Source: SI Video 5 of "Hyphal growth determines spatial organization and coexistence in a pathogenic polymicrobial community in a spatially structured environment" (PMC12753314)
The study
The authors grow three microbes found together in chronically infected lungs, Pseudomonas aeruginosa, Staphylococcus aureus and Candida albicans, on open agarose surfaces and in small microfluidic boxes modelled on the size of lung alveoli, and ask how confinement affects where each species lives and whether they coexist.

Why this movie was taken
It belongs to the experiments with pairs of species, which test what each member contributes. Here P. aeruginosa is left out. S. aureus (strain SH1000) expresses eGFP (green) and the C. albicans reference strain (CAF2.1) expresses dTomato (red), overlaid on brightfield (grey). Single panel: one square box, 150 µm per side and about 8 µm deep, closed at one end (apparently the top of the frame) and open at the other to a main channel perfused with artificial sputum medium at 37 °C. Epifluorescence, imaged every hour; the printed clock runs from 00:00 to 19:00 hours (20 frames). No scale bar.

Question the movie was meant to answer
Without P. aeruginosa, how do S. aureus and C. albicans grow and distribute themselves within the box over time?

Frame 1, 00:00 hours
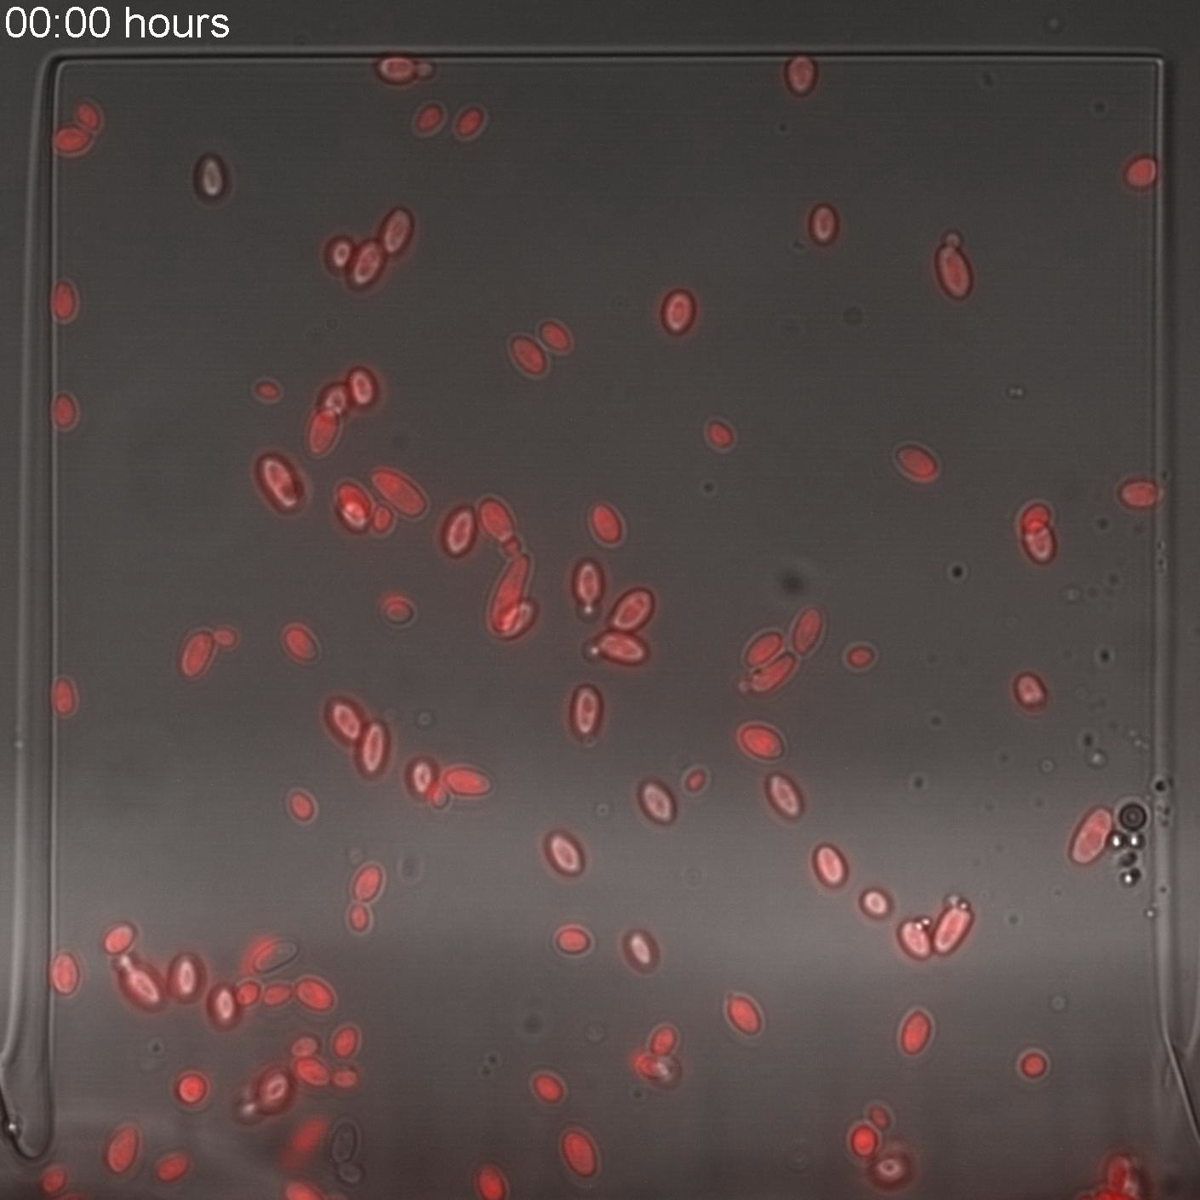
Two non-motile microbes share a shallow dead-end chamber. Fresh artificial sputum enters only by diffusion from the open mouth, so descendants stay unless growth or flow pushes them out. *Candida albicans* can bud as yeast or extend hyphae, and 37 °C with sputum-like nutrients generally favours hyphae. *Staphylococcus aureus* divides into clusters of cocci and is known to bind the hyphal adhesins Als1 and Als3 (PMC7884861). The experiment asks how the two divide this space without *P. aeruginosa*: whether the fungus fills it, and whether the bacteria grow in the gaps, cling to the fungus or are expelled.

At the start, *Candida* dominates the biomass as scattered ovoid yeasts, from the closed end to the mouth, with many open gaps. Small buds and mother–daughter pairs suggest that many were dividing when loaded, and I see no clear hyphae. Nearly all contain dTomato. One yeast near the closed end is dim, probably a weak expresser. Two empty-looking outlines near the mouth are not dead cells: each lies beside a blurred dTomato body of similar size, so these yeasts are still loose and were probably drifting between the brightfield and fluorescence exposures. The chamber is little deeper than a yeast, yet cells sit at different focal heights and some overlap.

*S. aureus* is sparse at best: no eGFP signal stands out. The tiny round bodies beside a few yeasts and near one side wall may be cocci, but could be small buds or debris; the largest sphere seems too big for a single coccus.

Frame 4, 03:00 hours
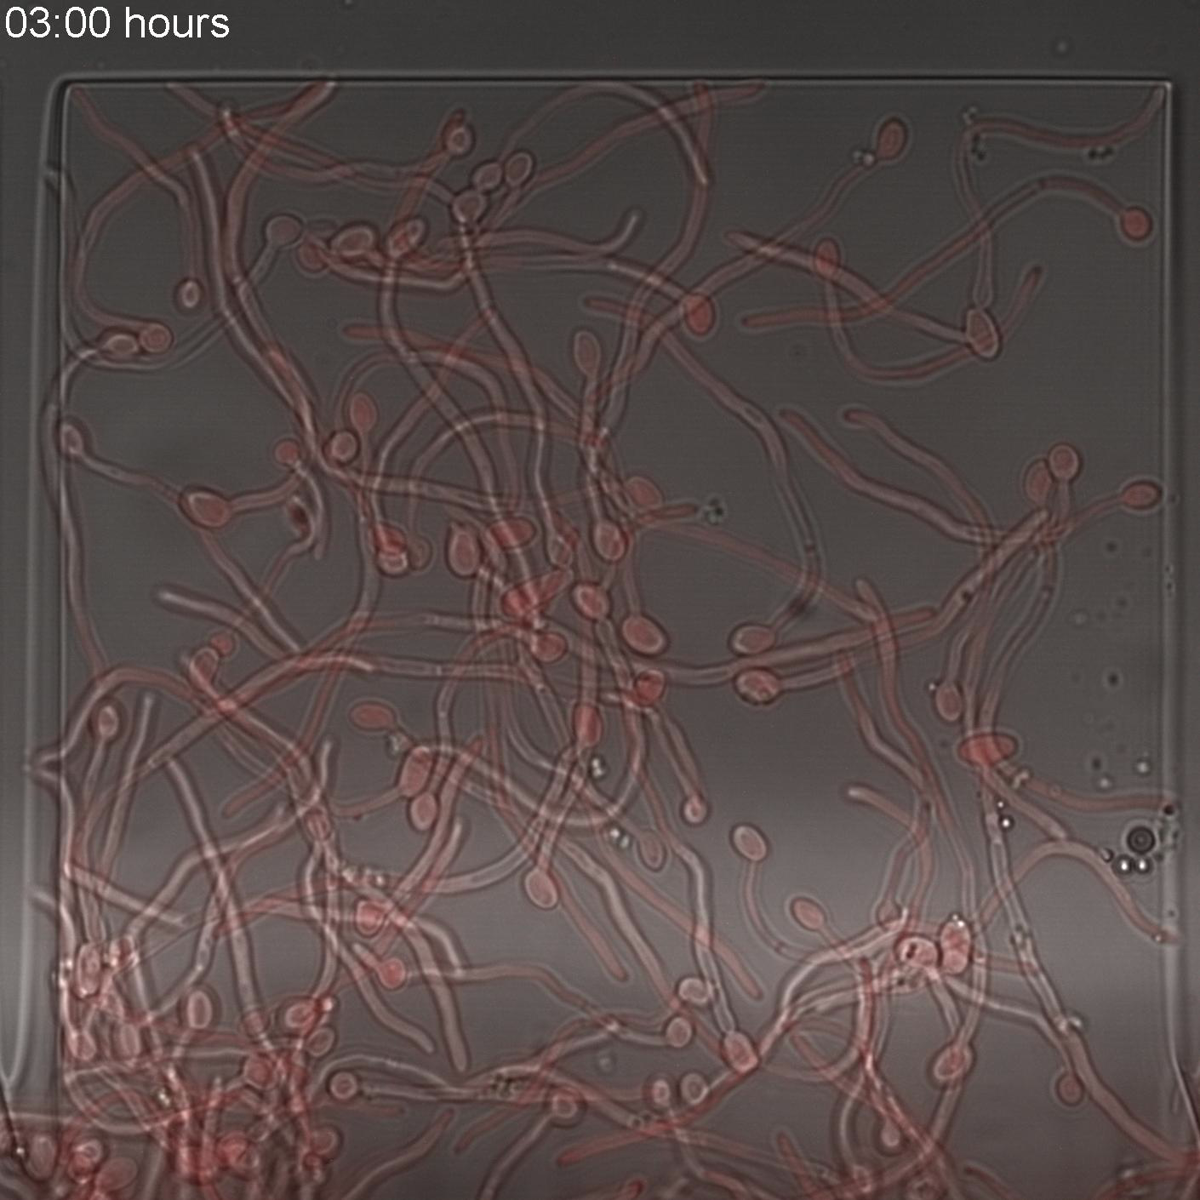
*Candida* has switched from budding to hyphal growth, and its filaments now span the chamber from mouth to closed end. Most yeasts had a germ tube by 1 h; by 3 h many filaments exceed 50 µm, roughly 20 µm per hour. Their near-uniform width fits tip extension, in which vesicles carry membrane and wall enzymes to the apex, probably triggered by 37 °C and the medium. Hyphae cross within the shallow depth and some bend along the walls, while mother yeasts change position, probably pushed by their own filaments. The dTomato signal dims, probably as cytoplasm spreads and vacuoles enlarge, though bleaching could contribute.

Small round bodies lie beside several hyphae, and some that were single or paired at 2 h are now clusters. They are probably *S. aureus* dividing against the fungus, although no clear eGFP confirms this and contact alone does not prove adhesion. The large sphere near the side wall has not grown, so it is probably debris or a bubble.

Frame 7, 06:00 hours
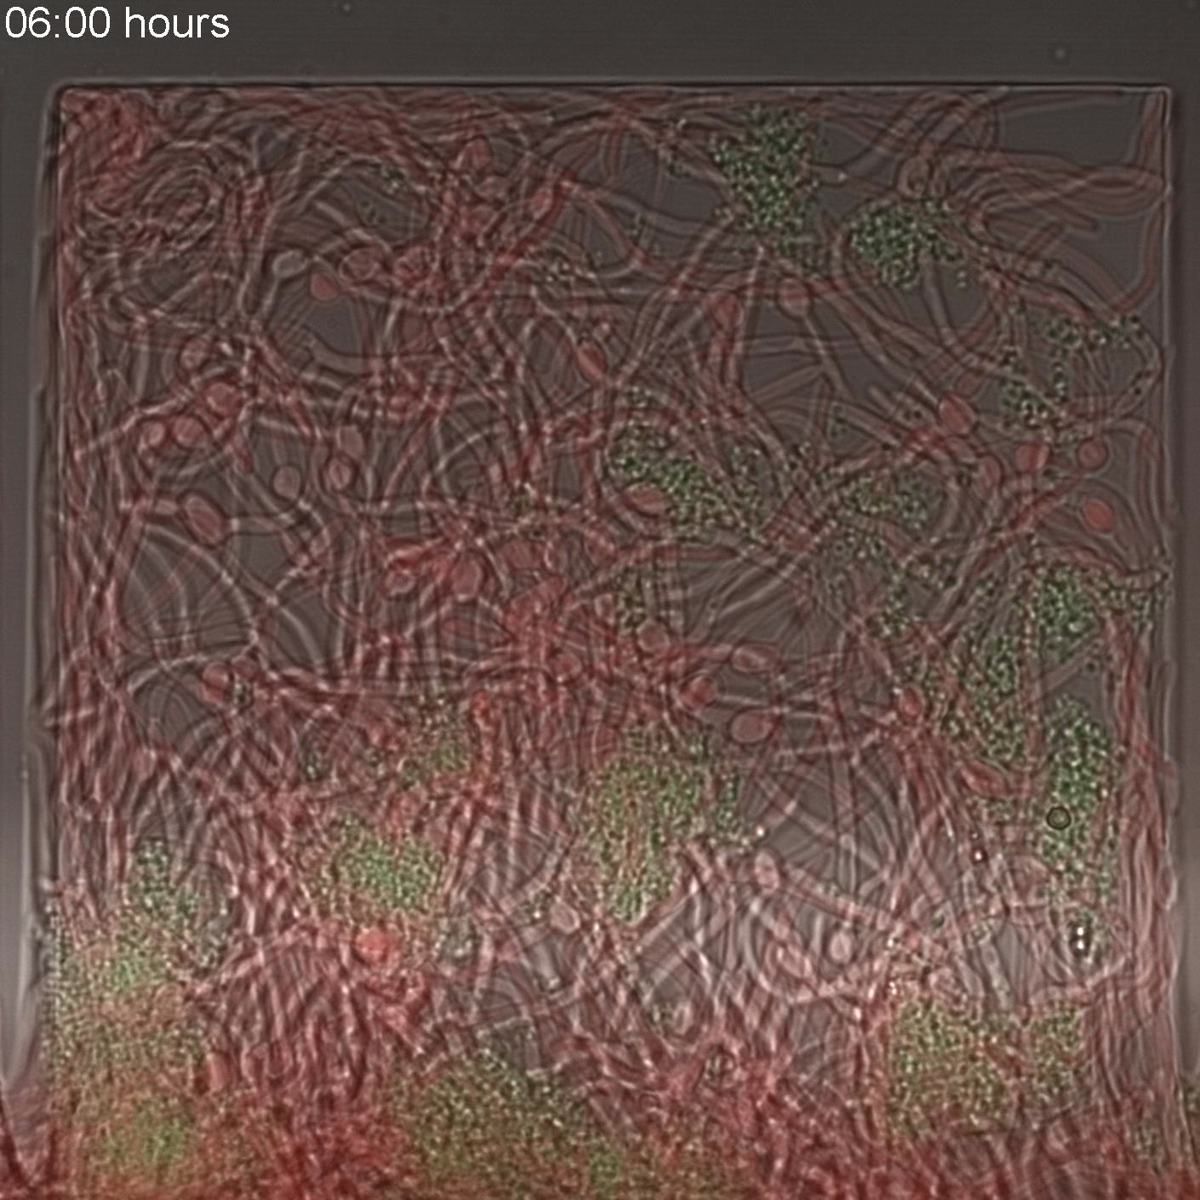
*S. aureus* is now multiplying quickly inside the hyphal mesh. The small bodies noted earlier carry eGFP, which confirms that they are cocci. Groups of a few cells at 3 h become microcolonies of roughly a hundred or more by 6 h, which suggests a doubling time of about 30–45 min. Daughters are non-motile and tend to stay attached after division, so growth stays local. Colonies fill the gaps between filaments and are largest near the mouth and along the side where *Candida* began sparse. Hyphae probably cage them, though adhesion may help. Some groups spread into looser strings, perhaps dragged by moving hyphae.

*Candida* is still extending and probably branching. Its filaments bundle along the side walls and coil in a closed-end corner, as expected when growing tips meet a barrier. dTomato looks stronger where hyphae stack, especially at the mouth. Both species still grow at the closed end, so nutrients evidently reach it.

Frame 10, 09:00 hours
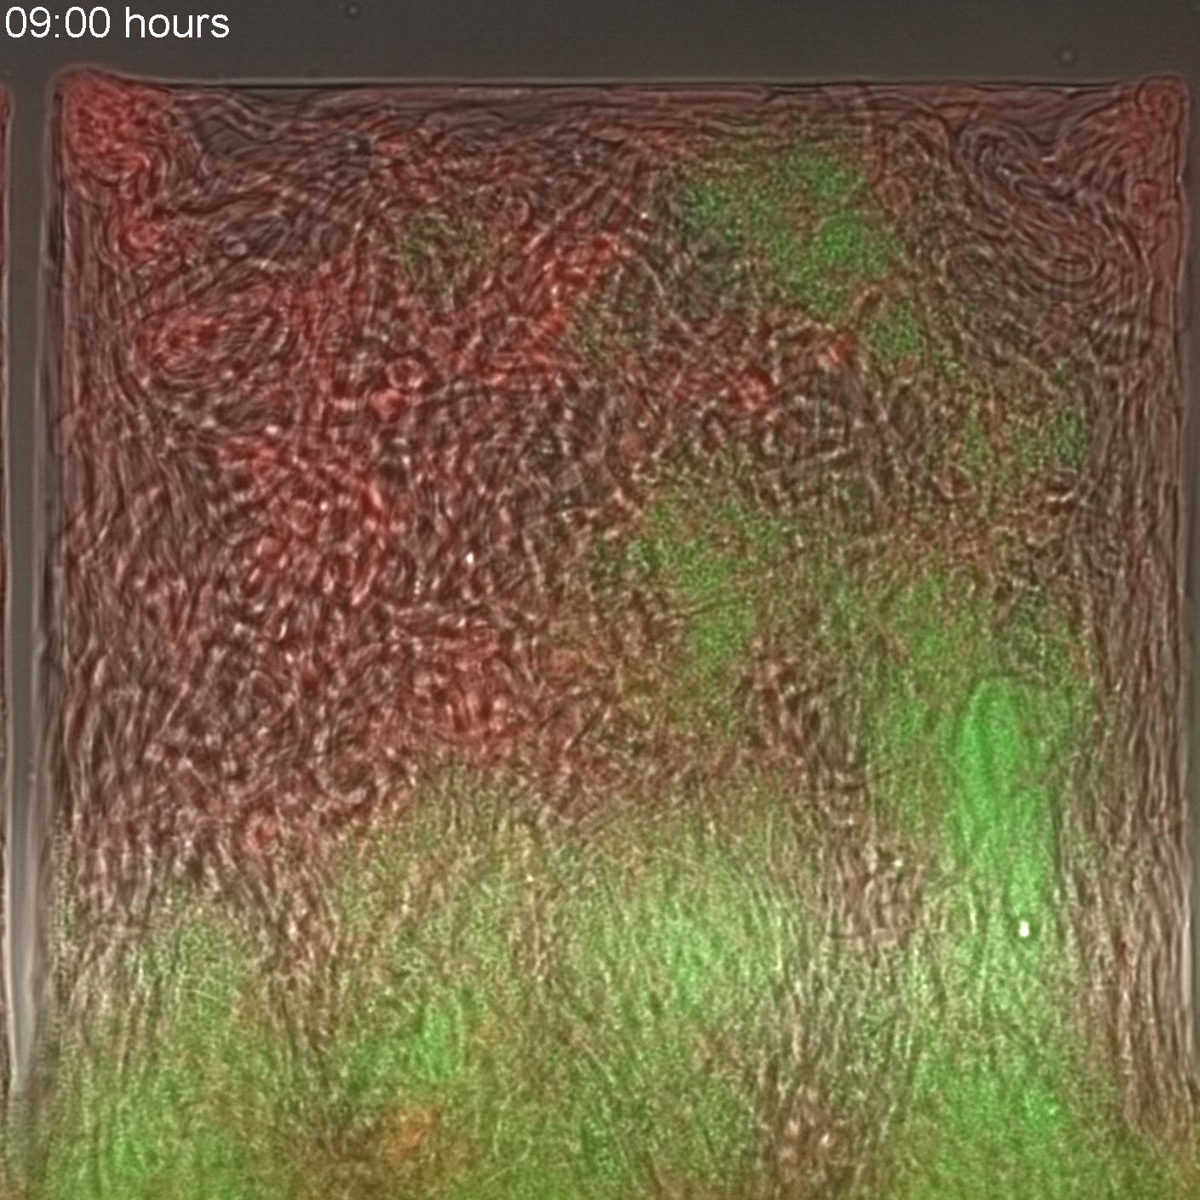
The two species have now packed the chamber, so growth displaces neighbours and has begun to expel them. A bright dTomato clump near the mouth is carried about 26 µm outward in 3 h, slowing from roughly 9–10 to 6 µm per hour, while by 8–9 h the closed end hardly moves. Dead-end growth would produce that gradient.

*S. aureus* microcolonies expanded between the hyphae and merged, mostly by 8 h, into a nearly continuous mass across the mouth third, with an arm along one side. Brighter eGFP, with cocci no longer individually resolvable, suggests that they are stacking through the depth. Where hyphae bound a colony, it becomes a dense, elongated pocket, which supports the caging idea.

*Candida* holds the side walls, closed-end corners and the half where few cocci were seen earlier. Its filaments run parallel along the walls and fold into whorls at the closed end, as expected when growing hyphae buckle. Filaments also thread the bacterial mass, so the species interpenetrate. This patchwork probably reflects where founder cocci landed and which gaps hyphae left.

The community also deforms its container. Between 7 and 9 h a side wall shifts outward by about 2 µm, the neighbouring box comes into view beyond the opposite wall, and the closed-end wall bulges where hyphae are wedged into a corner. Growth pressure from both boxes is the likely cause, because features outside the box stay fixed.

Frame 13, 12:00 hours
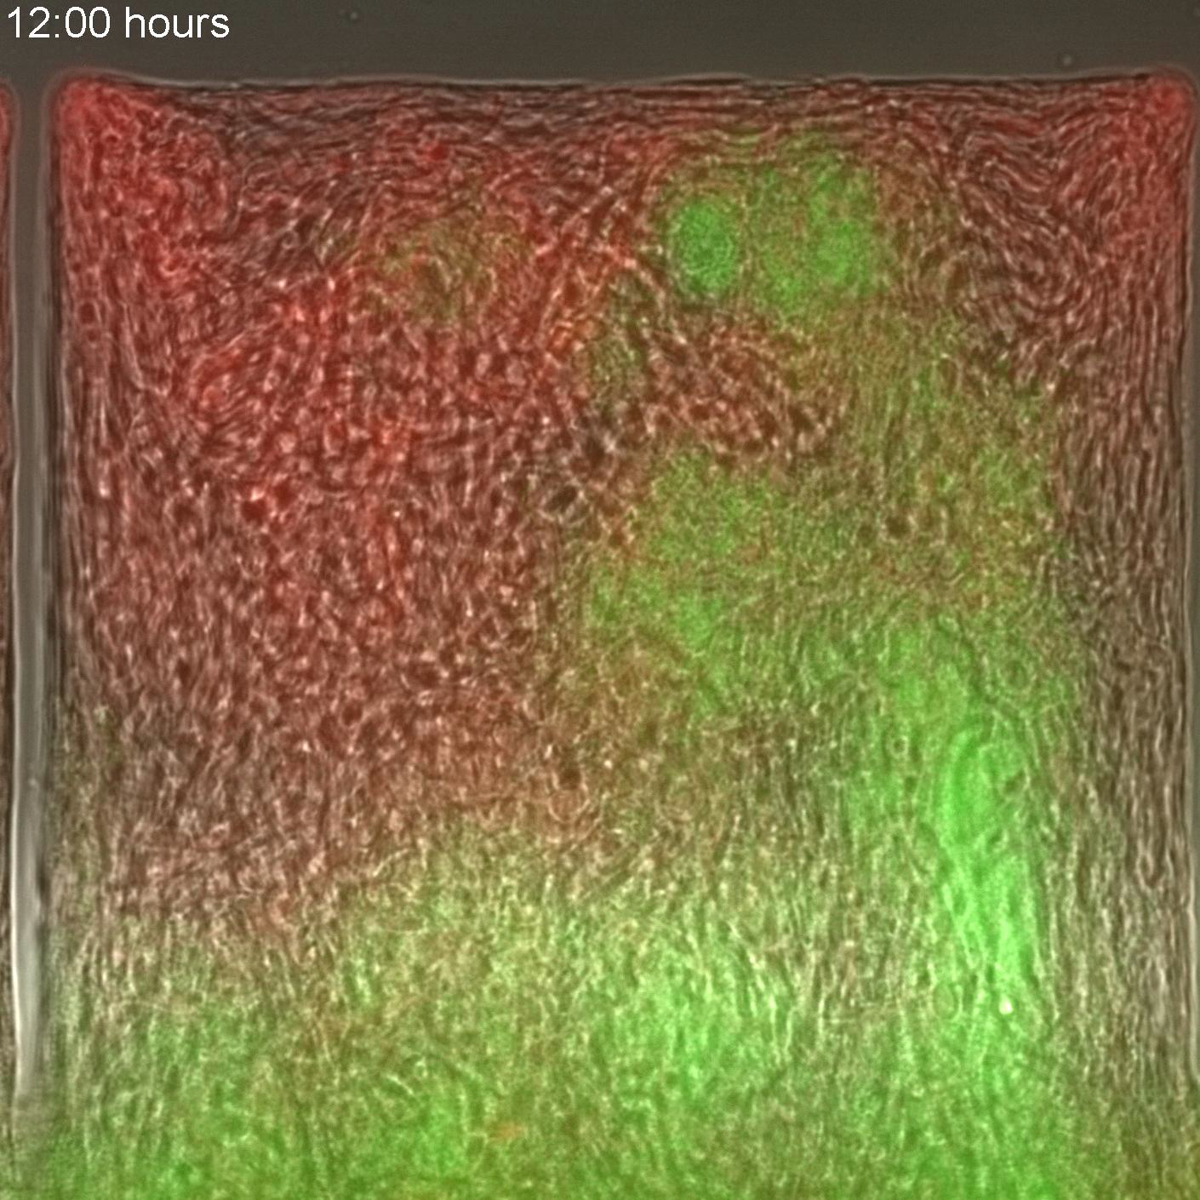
The packed community keeps running as a slow conveyor toward the only exit, but its growth is slowing. The tall *S. aureus* pocket creeps mouthward at just under 3 µm per hour and a bright speck in its lower end at about 3.4, with the part nearer the mouth moving faster, as cumulative growth would predict. The interior lengthens by 3.7% per hour at first and 2.7% by 12 h, yet it also narrows sideways by 1.5–1.9% per hour as wall-side material moves inward. Its area therefore expands only about 2% per hour, falling below 1%, far less than the earlier doubling rate. Crowding, nutrient depletion or both probably slow growth, though stacking in depth could hide some of it.

The closed-end *S. aureus* colony barely moves, at no more than about 1 µm per hour, and its eGFP condenses into two rounded, brighter lobes, consistent with denser packing within a hyphal cage. *Candida* fills the remaining gaps there, and dTomato strengthens in the corners and fungus-rich half, probably from added biomass. The bright fungal clump near the mouth is carried out of the box, reaching the edge of view at 11 h and gone by 12 h, so it is expelled. Otherwise the patchwork persists, with neither species displacing the other.

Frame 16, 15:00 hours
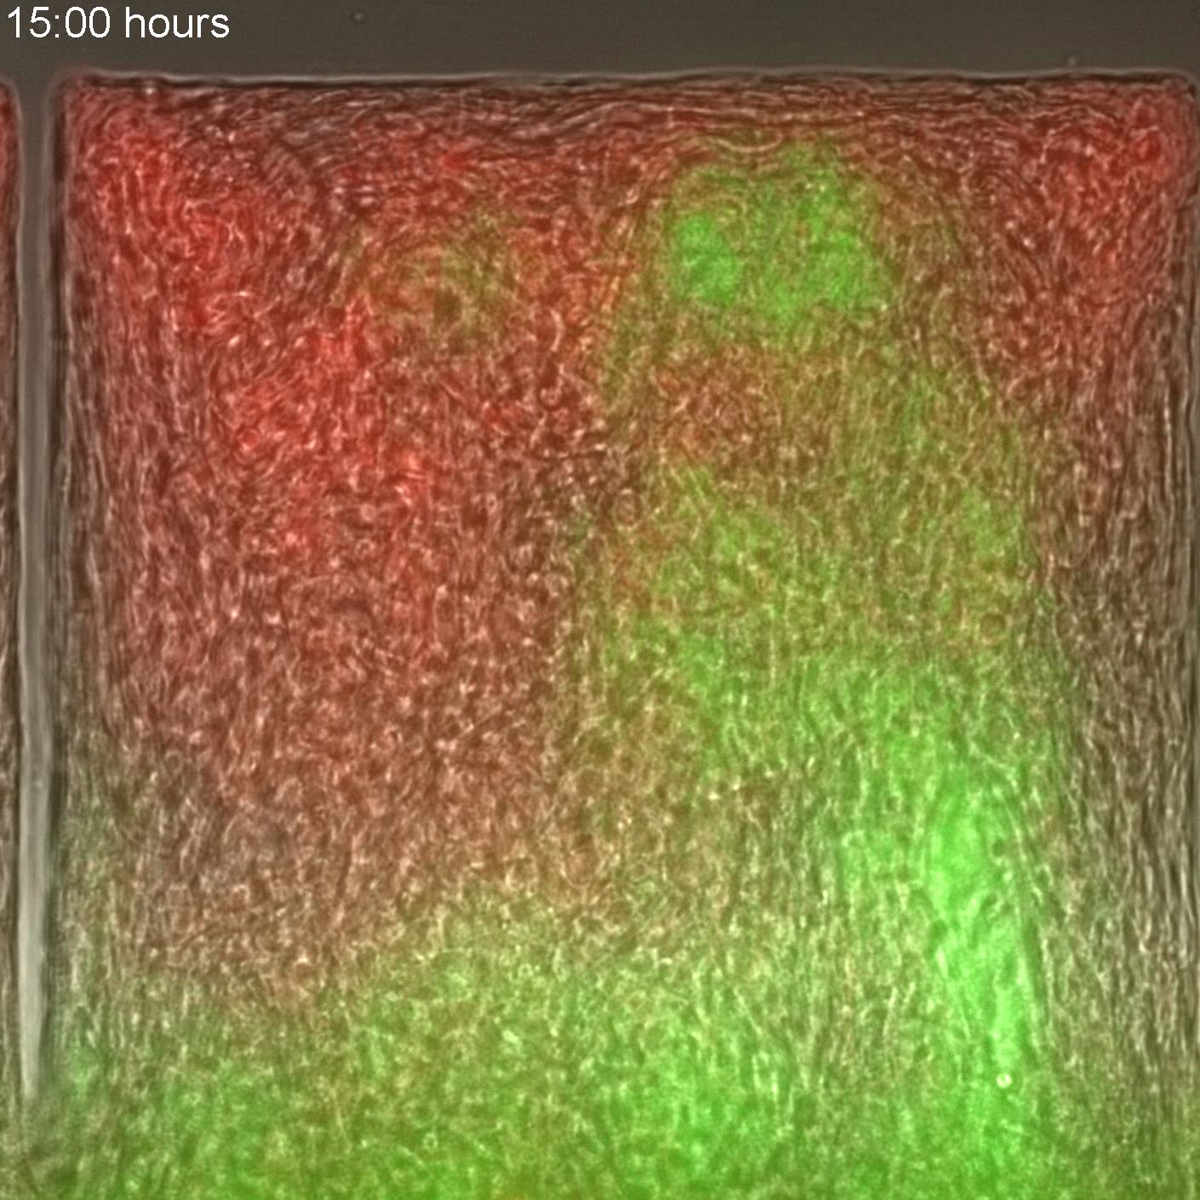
The conveyor keeps running, but its push now seems to come from the fungus-lined margins rather than from growth throughout the box. Flow dips just after 12 h, then recovers: the bright speck moves about 10 µm mouthward in 3 h (2.7 rising to 3.8 µm per hour), and the *S. aureus* pocket and the *Candida*–*S. aureus* border move about 8–9 µm. The interior lengthens by about 2% per hour while narrowing sideways by nearly as much, so its area hardly grows after 13 h. The wall-side hyphal bands probably thicken and squeeze it like a tube, although growth in depth would not show. The closed-end *S. aureus* colony still moves only about 2 µm, mostly late in the interval, whereas *Candida* in the corners beside it moves about 6 µm.

Material nearest the mouth is lost first: a small dTomato patch there drifts out of view by 15 h. *Candida* territory consequently extends mouthward as the front *S. aureus* is displaced, probably pushed rather than killed.

Deeper in, the closed-end *S. aureus* lobes become less distinct, and the *Candida* patch below them shrinks amid finer-textured growth with eGFP. Cocci or thin hyphae probably infiltrate it, although a focus shift may contribute. dTomato strengthens in the fungus-rich half, and both species persist.

